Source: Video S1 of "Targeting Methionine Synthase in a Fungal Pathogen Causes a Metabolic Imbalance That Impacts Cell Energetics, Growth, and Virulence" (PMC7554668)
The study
The authors test methionine synthase (gene metH) as an antifungal target. In their H_OFF strain, metH is under a tetOFF promoter, so adding doxycycline (Dox) lowers its transcription, imitating a drug against the enzyme before one exists.

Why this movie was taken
To follow individual H_OFF cells while metH is switched down and after Dox is removed. Dox was added to conidia (spores) grown for 8 h, in medium containing methionine, and withdrawn after 16 h of incubation. The images are greyscale transmitted light, with no fluorescent marker. Two fields are shown side by side; neither is labelled and the paper does not say how they differ (possibly with and without Dox, but this is unsure). The right panel is black in the last frame; the paper does not say why. The printed clock runs from -6.0 h to 40.0 h; zero is probably Dox addition, but this is not stated. Scale bar 20 µm.

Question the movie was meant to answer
How does growth of the H_OFF strain behave over time before, during and after Dox exposure?

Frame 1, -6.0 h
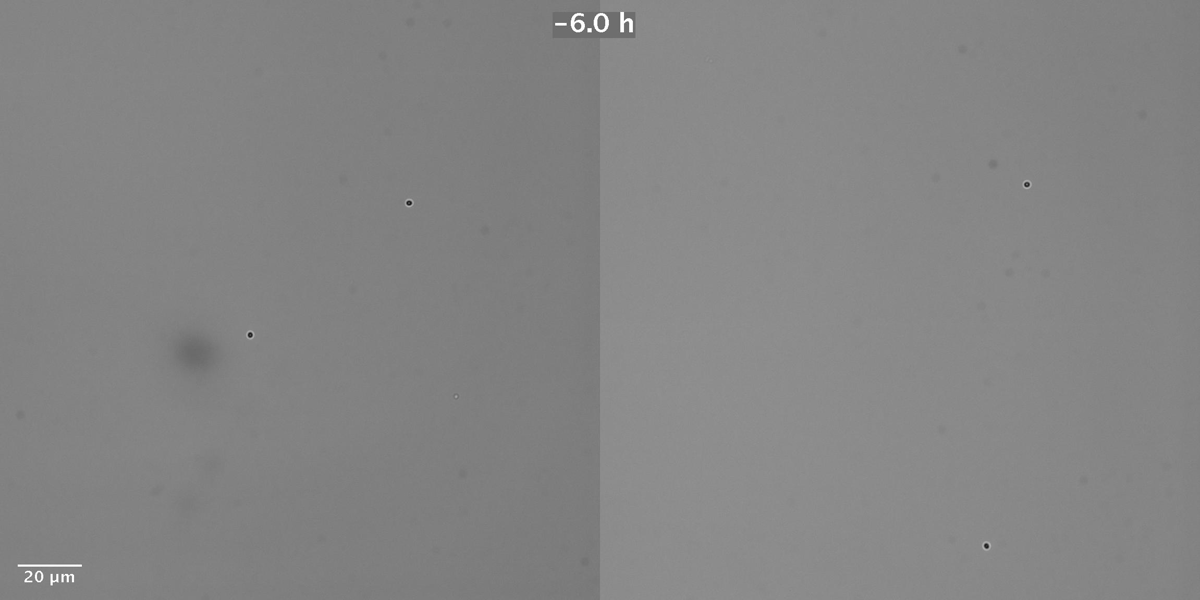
Each field holds two conidia of the H_OFF strain, still ungerminated: compact, round cells roughly 2–3 µm across, about the size of resting *A. fumigatus* spores, with no germ tube. If zero marks Dox addition at 8 h of growth, they have had about 2 h in medium. They may already be rehydrating and restarting metabolism, but transmitted light cannot show that, and swelling is not yet evident.

In this species, a conidium that senses nutrients normally swells evenly, then chooses a polar site and pushes out a germ tube. The tube becomes a hypha that extends at its tip, fed by secretory vesicles carrying membrane and wall-building enzymes, and later branches.

That growth draws on one-carbon metabolism. Methionine synthase moves a methyl group from 5-methyl-tetrahydrofolate to homocysteine, making methionine, the precursor of S-adenosylmethionine, and freeing tetrahydrofolate for other reactions such as nucleotide synthesis. Without Dox, the tet transactivator should keep metH transcribed; Dox releases it from the promoter. Enzyme already made must then decay or be diluted, so any effect should lag. Because the medium supplies methionine, a growth defect would point beyond simple methionine starvation. Withdrawing Dox tests whether the cells can recover. These spores are the pre-repression baseline.

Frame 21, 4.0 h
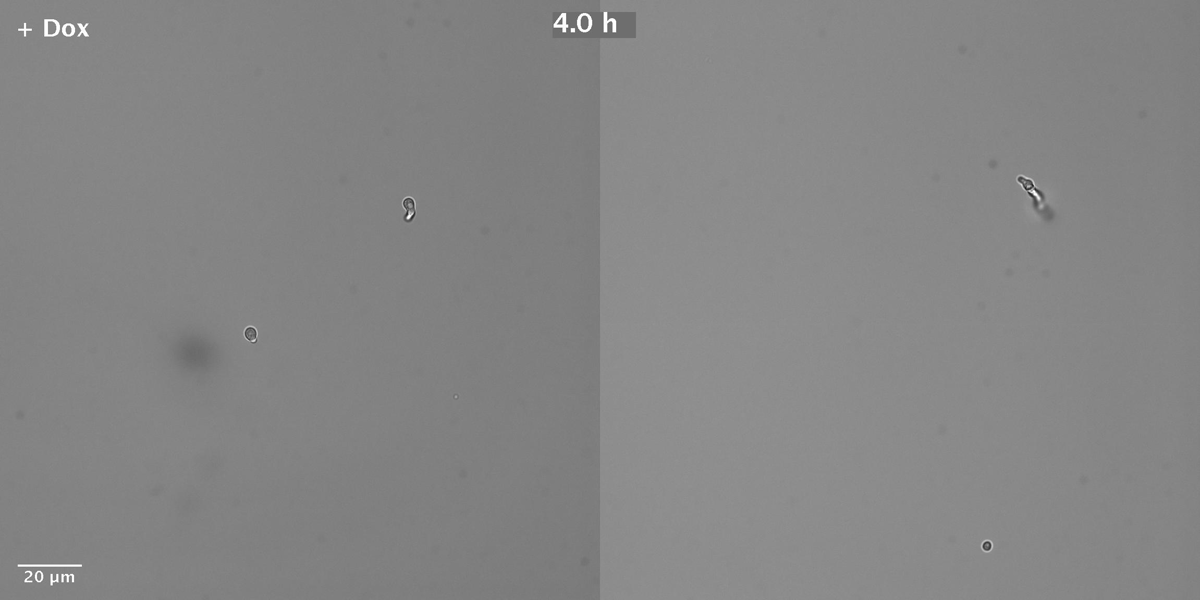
The conidia have left dormancy and are germinating, each on its own schedule. The "+ Dox" label appears exactly at 0.0 h, which supports zero as Dox addition; it sits over the left field, so the right is probably the untreated comparison.

Swelling is evident by −1.0 h in the fastest spore, the upper one on the right. Both left spores are also swelling before Dox, their projected area up by roughly 40–50% at 0.0 h, so they meet the drug already activated. The fastest spore begins polarising around 0.5 h, and by 4.0 h its main germ tube, partly out of focus, and a short opposite outgrowth span roughly 16 µm. On the left, the upper spore becomes pear-shaped at about 2.0 h and pushes out a short germ tube by 4.0 h, while its neighbour has swollen to about 4–5 µm and shows a first bud. The lower right spore is still round and only slightly enlarged.

The left cells can therefore still grow and polarise after Dox, probably using methionine synthase made earlier. Because the slowest spore is on the right and the fields already differed before Dox, the lag between them cannot yet be attributed to repression.

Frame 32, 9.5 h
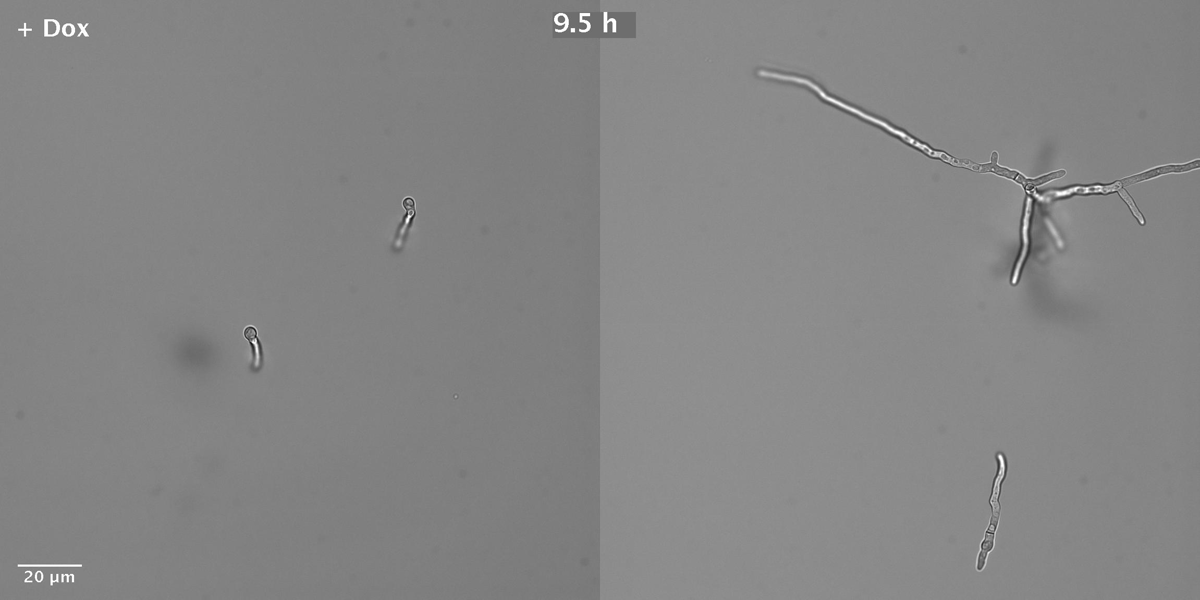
The two fields now part ways: the Dox-treated germlings are slowing almost to a halt, while the probable untreated cells accelerate into branching hyphae. Under Dox, both cells lengthen their germ tubes mainly before about 7 h, then add only a few micrometres, ending near 14–17 µm including the spore, with no visible branches. In the other field, the leading hypha of the upper colony speeds from roughly 20 to 35 µm/h after 7.5 h, and side branches emerge behind the tips.

The lower right spore, still round at 4 h, has overtaken both treated germlings at about 36 µm, so late germination alone no longer explains the gap. Only two cells per field are followed, and treated tubes tilting out of focus may look short.

The delayed slowdown fits existing methionine synthase running down. Since methionine is supplied, folate trapped as 5-methyl-tetrahydrofolate, limiting nucleotide synthesis, is one possible cause. Whether the cells are dying or merely paused is not visible.

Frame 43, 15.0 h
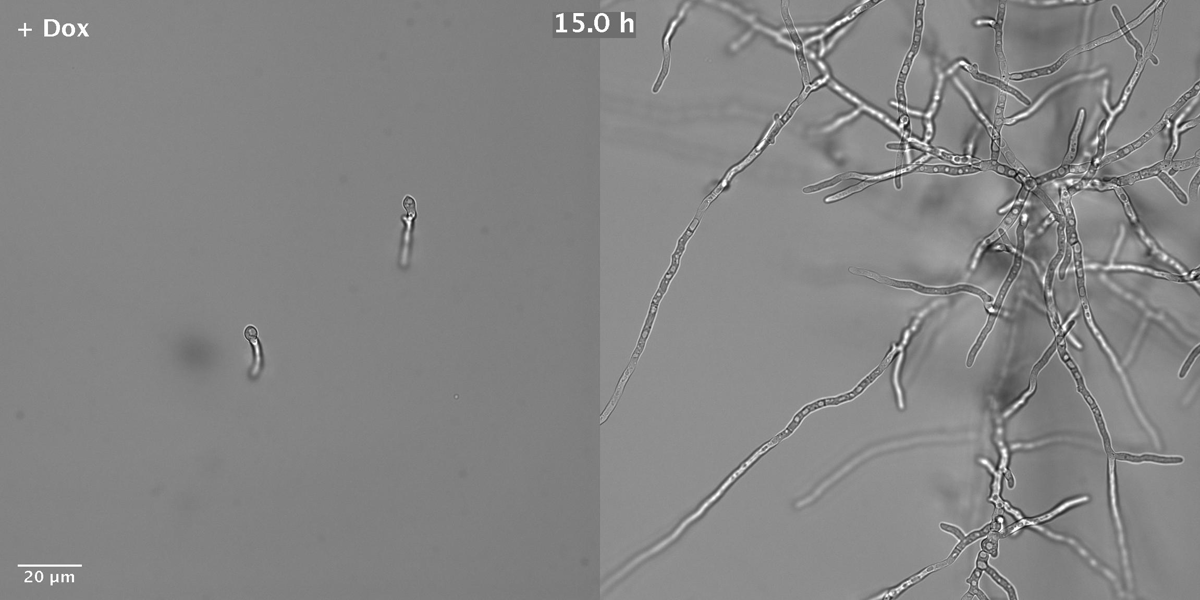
The Dox-treated germlings are strongly restrained but not fully arrested. The upper one lengthens from roughly 16 to 21 µm, about 1 µm/h, and the lower one gains perhaps 2 µm, though settling into focus may account for some of this. Extension is slowest around 10.5–12.5 h, near 0.5 µm/h, then picks up a little in the upper cell. From about 14.0 h that cell also raises a bump at the neck of its germ tube, a clear side outgrowth by 15.0 h, while the far end of its spore body begins to taper; the lower cell stays unbranched. Neither visibly bursts. Slow extension plus a new site shows that the upper cell at least is still alive, probably living on residual methionine synthase, leaky transcription or stored material. It can still choose a growth site, so supply for growth looks limiting rather than tip organisation.

The probable untreated colonies build a network. Well-placed tips advance about 35–41 µm/h, and new side branches repeatedly emerge behind them, then extend and branch themselves, so tip number and biomass rise together. The late-germinating lower colony branches by 11.5 h, again arguing against a simple delay. Rounded compartments fill older segments, probably vacuoles, which in filamentous fungi commonly enlarge behind the growing tip.

Dox is still present; whether repression is reversible remains untested.

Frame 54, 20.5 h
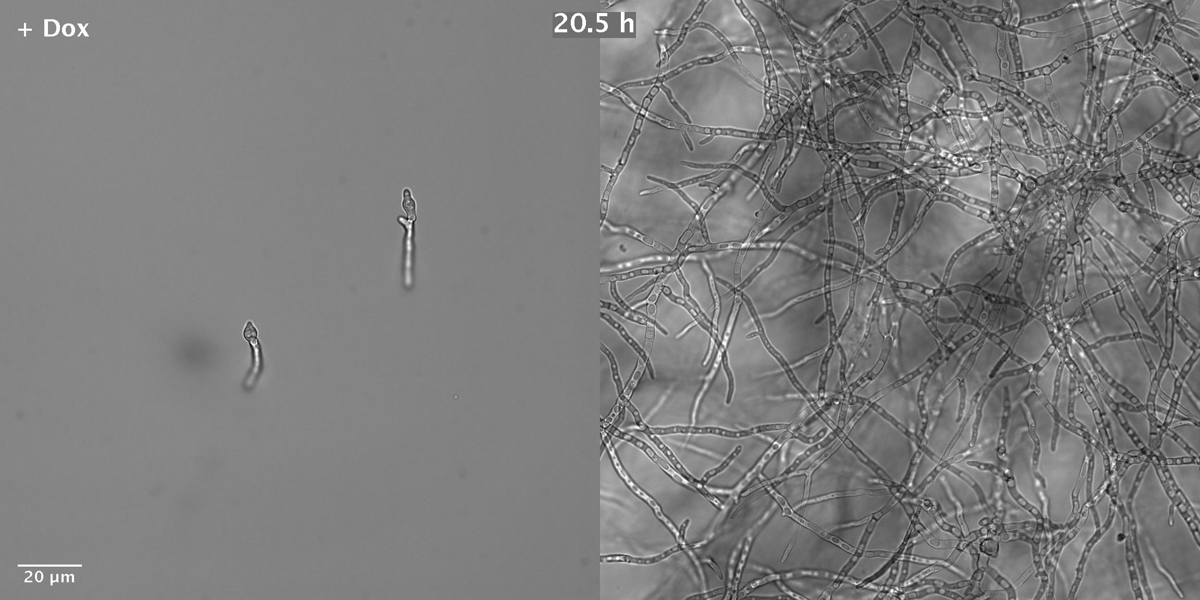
The Dox-treated germlings are still growing, slowly, and keep starting new growth sites. The upper one lengthens from about 22 to 31 µm end to end, roughly 1.5 µm/h, and the lower one at about half that pace. The tapering end of the upper spore body becomes a small bud opposite the germ tube by 16.5–17 h, and the lower spore follows with its own by about 17.5 h. The outgrowth at the upper cell's neck enlarges into a short stub. Both cells are evidently alive and can still establish polarity, but they sustain little extension at any site, as expected if methionine synthase limits biosynthesis. The Dox label remains and neither cell surges, so this is not yet evidence of recovery.

The probable untreated mycelium keeps invading its remaining gaps until about 20 h, then changes less as the field becomes full. Crowding or depletion of nutrients or oxygen could slow it, although growth may continue out of focus. A few hyphal stretches turn pale or granular, possibly through local lysis.

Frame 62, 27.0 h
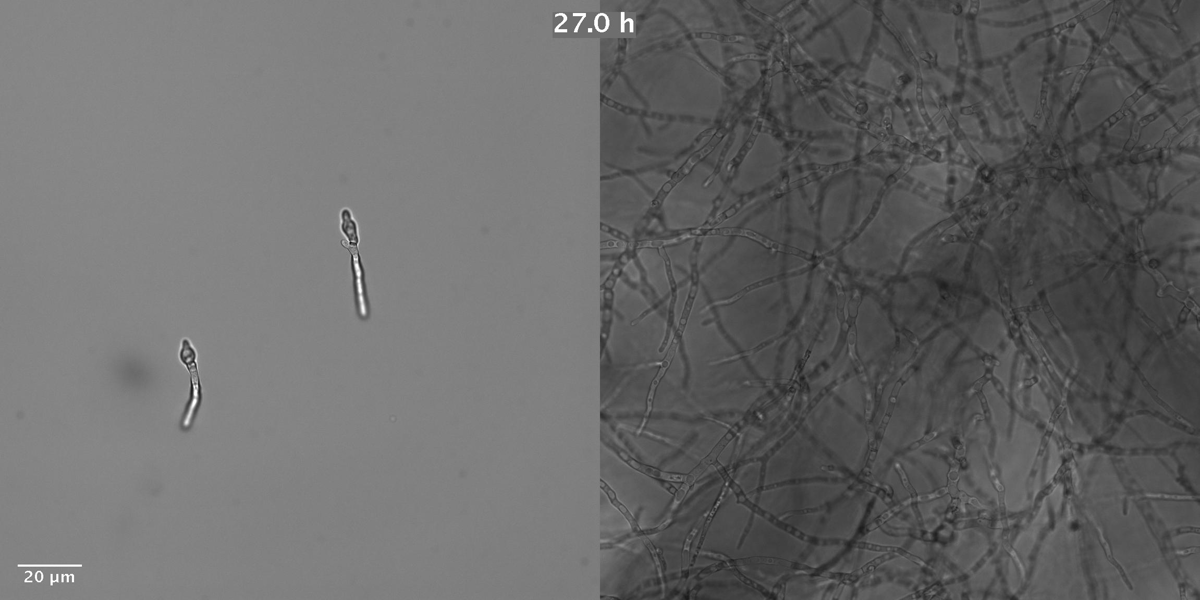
The formerly Dox-treated germlings have entered the withdrawal phase but have not resumed rapid growth. The Dox label is present at 21.0 h and gone at 24.0 h, with no frames between, and the fields have shifted, as expected from a medium change during that gap. This is later than the stated 16 h, unless that is counted differently. From 24.5 to 27.0 h each cell gains only about 1–2 µm, the upper one reaching roughly 33 µm and the lower near 28 µm. That is slower than the upper cell's roughly 1.5 µm/h late in Dox, so growth dips after the exchange before any recovery. The lower cell's larger gain came around the exchange, so tilting or better focus could account for part of it.

Both cells stay intact and still creep forward. Enzyme may keep running down until new synthesis catches up, or handling may have checked growth. Recovery probably lags because residual Dox must clear, the transactivator must rebind, methionine synthase must be remade, and metabolite pools must rebalance.

The probable untreated field darkens steadily while its neighbour stays bright, suggesting mycelium thickening above the focal plane and blocking light. That supports continued out-of-focus growth, although in-focus hyphae change little.

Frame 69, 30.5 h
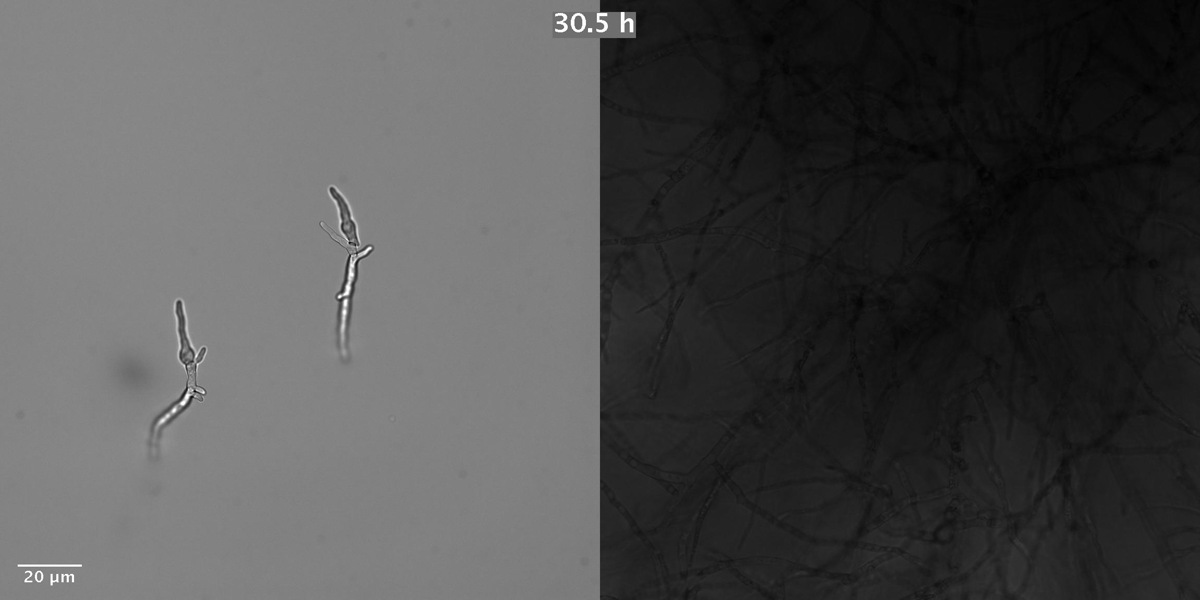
The formerly Dox-treated germlings are now recovering, so repression had restrained them without killing them. They gain little until about 28.5 h, then accelerate: the upper cell goes from roughly 37 to 54 µm end to end by 30.5 h, and the lower from about 29 to 48 µm. Their combined extension reaches some 11–13 µm/h in the last hour, still well below the 35–41 µm/h of single untreated tips.

The small buds on the spore bodies elongate into second germ tubes while the original tubes extend, and new side branches appear by 30 h near the spores and along the tubes. Growth resuming at old and new sites suggests that biosynthetic supply has returned to cells that kept their polarity machinery. The lag of several hours after withdrawal fits Dox clearing and methionine synthase being remade, though fresh medium could contribute.

The probable untreated mycelium now blocks most light, consistent with continued thickening.

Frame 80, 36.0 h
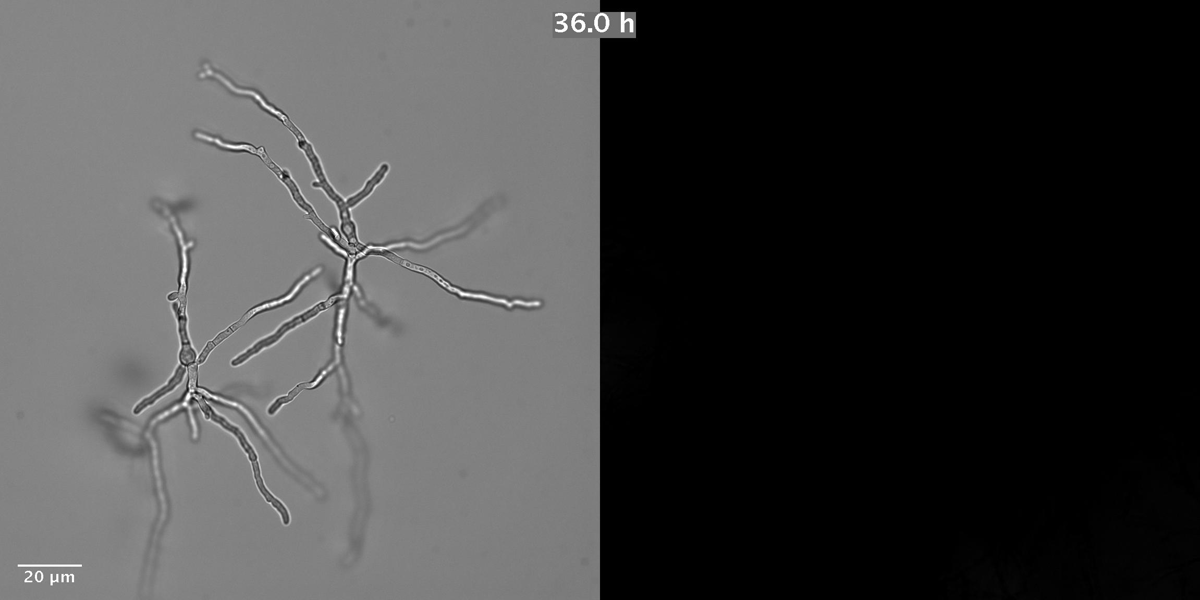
The released H_OFF germlings have gone from recovering to building branched colonies, so the restraint imposed by repressing metH was largely reversible. Both develop roughly eight or more tips from the spore, neck and older tubes; the upper colony grows from about 54 to 160 µm end to end, and the lower exceeds 120 µm and runs out of view.

Leading tips speed up to about 18 µm/h in the upper colony and 20–22 µm/h in the lower by 32.5–33 h, roughly half the untreated rate. The lower colony's leader then stops within half an hour, at 33.0–33.5 h, and its apex splits in two; an upper hypha bends sharply at about the same time, leaving a bump at the elbow. The upper leader slows to about 3 µm/h by 35 h, and well-focused tips run at roughly 2–7 µm/h by 36 h while short side outgrowths appear behind them. A tip that stalls and splits has probably lost its single growth axis, as could happen when vesicle or wall supply falters. Supply is probably now shared among many tips, and methionine synthase or metabolite pools may not be fully restored; local nutrient limits, or tips growing out of focus, could also contribute.

The probable untreated mycelium now blocks nearly all light, as progressive thickening would predict, though its hyphae and their growth can no longer be assessed.

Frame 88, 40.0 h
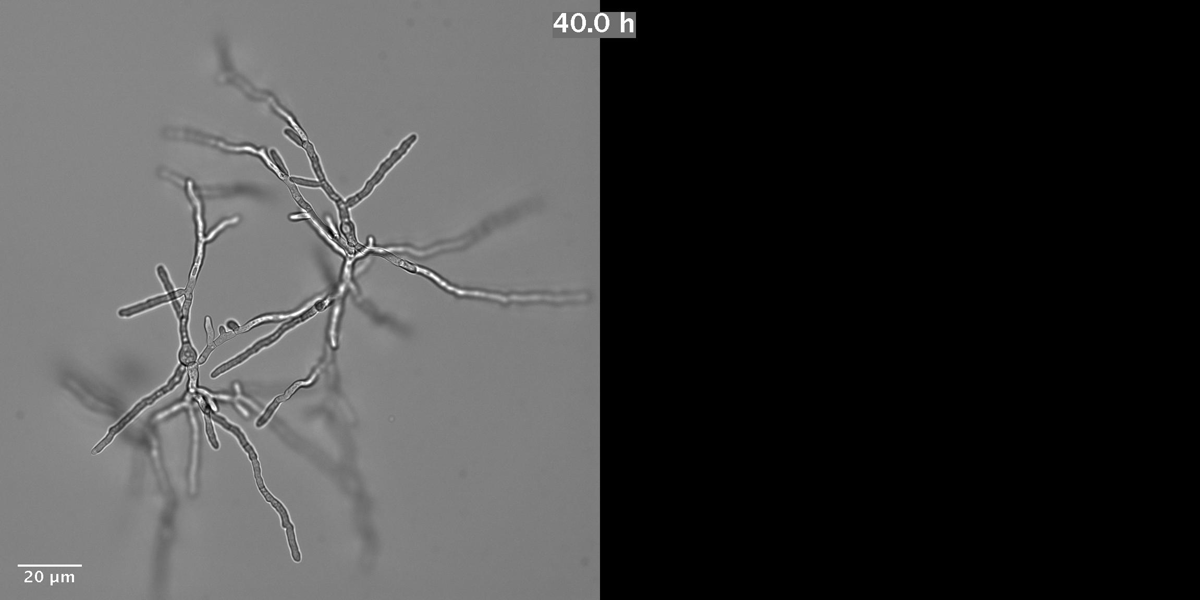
The released H_OFF colonies keep growing but shift further from extending a few leading tips toward starting many branches. Well-focused tips of both colonies advance about 2–6 µm/h until 37.5 h and then only about 1.5–3.5 µm/h, continuing the slowdown, although some tips leave focus.

Meanwhile, stubs on older hyphae become branches, one in the lower colony reaching about 20 µm. In that colony a single septate stretch of hypha near the spore puts out three closely spaced buds between 36.5 and 37.5 h, spread over neighbouring compartments and mostly close to cross-walls; the one nearest the spore lengthens while the others stay short. The same hypha swings against the neighbouring colony, but fusion is not resolvable.

Visible hyphal area now grows at only about half its rate around 32–33 h although tips have multiplied, which weakens the idea that the cells have surplus supply for new tips. More likely the older tips are impaired and growth is redirected to new sites, or a limited supply is shared among them; hyphae leaving focus make this comparison approximate. Neither explanation shows methionine synthase fully restored, and nutrient limits remain possible. Sustained growth about 16–19 h after withdrawal confirms that repression was mainly growth-halting for these two cells, though two cells cannot give a survival rate. The probable untreated field is now opaque and uninformative.

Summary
Methionine synthase regenerates methionine and frees tetrahydrofolate for nucleotide synthesis, so it probably helps supply hyphal growth. Two H_OFF conidia per field begin compact and ungerminated (−6.0 h). Under Dox, added at 0.0 h by its label, both cells still germinate, probably on enzyme made earlier, and lengthen mainly before about 7 h. They then slow to roughly 0.5–1.5 µm/h, pushing out only buds and a short stub by 20.5 h. In the probable untreated field, single tips reach 35–41 µm/h and a branched mycelium fills the view by about 20 h, before thickening mycelium apparently blocks the light.

The Dox label disappears between 21.0 and 24.0 h, when no frames were taken. The restrained cells gain little until about 28.5 h, then extend old tubes and buds and start branches by 30.5 h. Leading tips peak near 18–22 µm/h at 32.5–33 h; one then stops abruptly and splits. Tips slow to about 1.5–3.5 µm/h as many short branches appear by 40.0 h. The lag fits Dox clearing and enzyme resynthesis, neither of which is visible here.

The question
H_OFF cells germinate after Dox addition, slow strongly after some 7 h without fully stopping, and resume branching growth several hours after withdrawal. The movie answers this partly. The course in these two cells is clear: restraint at 9.5 and 20.5 h, recovery at 30.5 h, colonies at 40.0 h. Growth before Dox is thinly covered, since the left spores had only begun to swell.

In the companion wild-type movie, cells in both fields, including the one beneath the Dox label, branch by about 9 h and cover most of the view by about 18 h. Dox alone therefore does not explain the restraint. Attribution to metH is still indirect: the comparison field here is unlabelled, holds both the earliest and the latest spore to germinate, and became opaque; enzyme level is not measured, and fresh medium may have aided recovery. Two cells cannot give a survival rate.

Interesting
1. Restrained germlings start new growth sites: the upper cell raises an outgrowth at its neck from about 14 h, and both spores bud opposite the germ tube by 16.5–17.5 h under Dox; these buds later become second germ tubes. Site selection may need less supply than extension. The observation is firm, the interpretation moderate. Test: image polarity and secretory-vesicle markers, and nuclei, during repression.

2. Recovered tips peak at about half the untreated rate, then slow while branches multiply. One leader stops within half an hour and splits (33.0–33.5 h), and three crowded buds form on one hypha (36.5–37.5 h). Visible hyphal area grows more slowly even as tips increase, so tips may be impaired, or a limited supply shared among too many. The pattern is fairly sure although focus varies; the cause is uncertain. Test: track methionine synthase, metabolites and tip vesicles after washout, with medium-change controls.

3. Slow extension persists throughout Dox, and is slower still, about 0.5–0.8 µm/h in the upper cell, just after the medium change. Leaky transcription, residual enzyme or stored metabolites could sustain it. I am fairly confident of it in the upper cell, less in the lower. Test: vary Dox dose, measure metH transcript and protein, and count survivors after longer exposures.

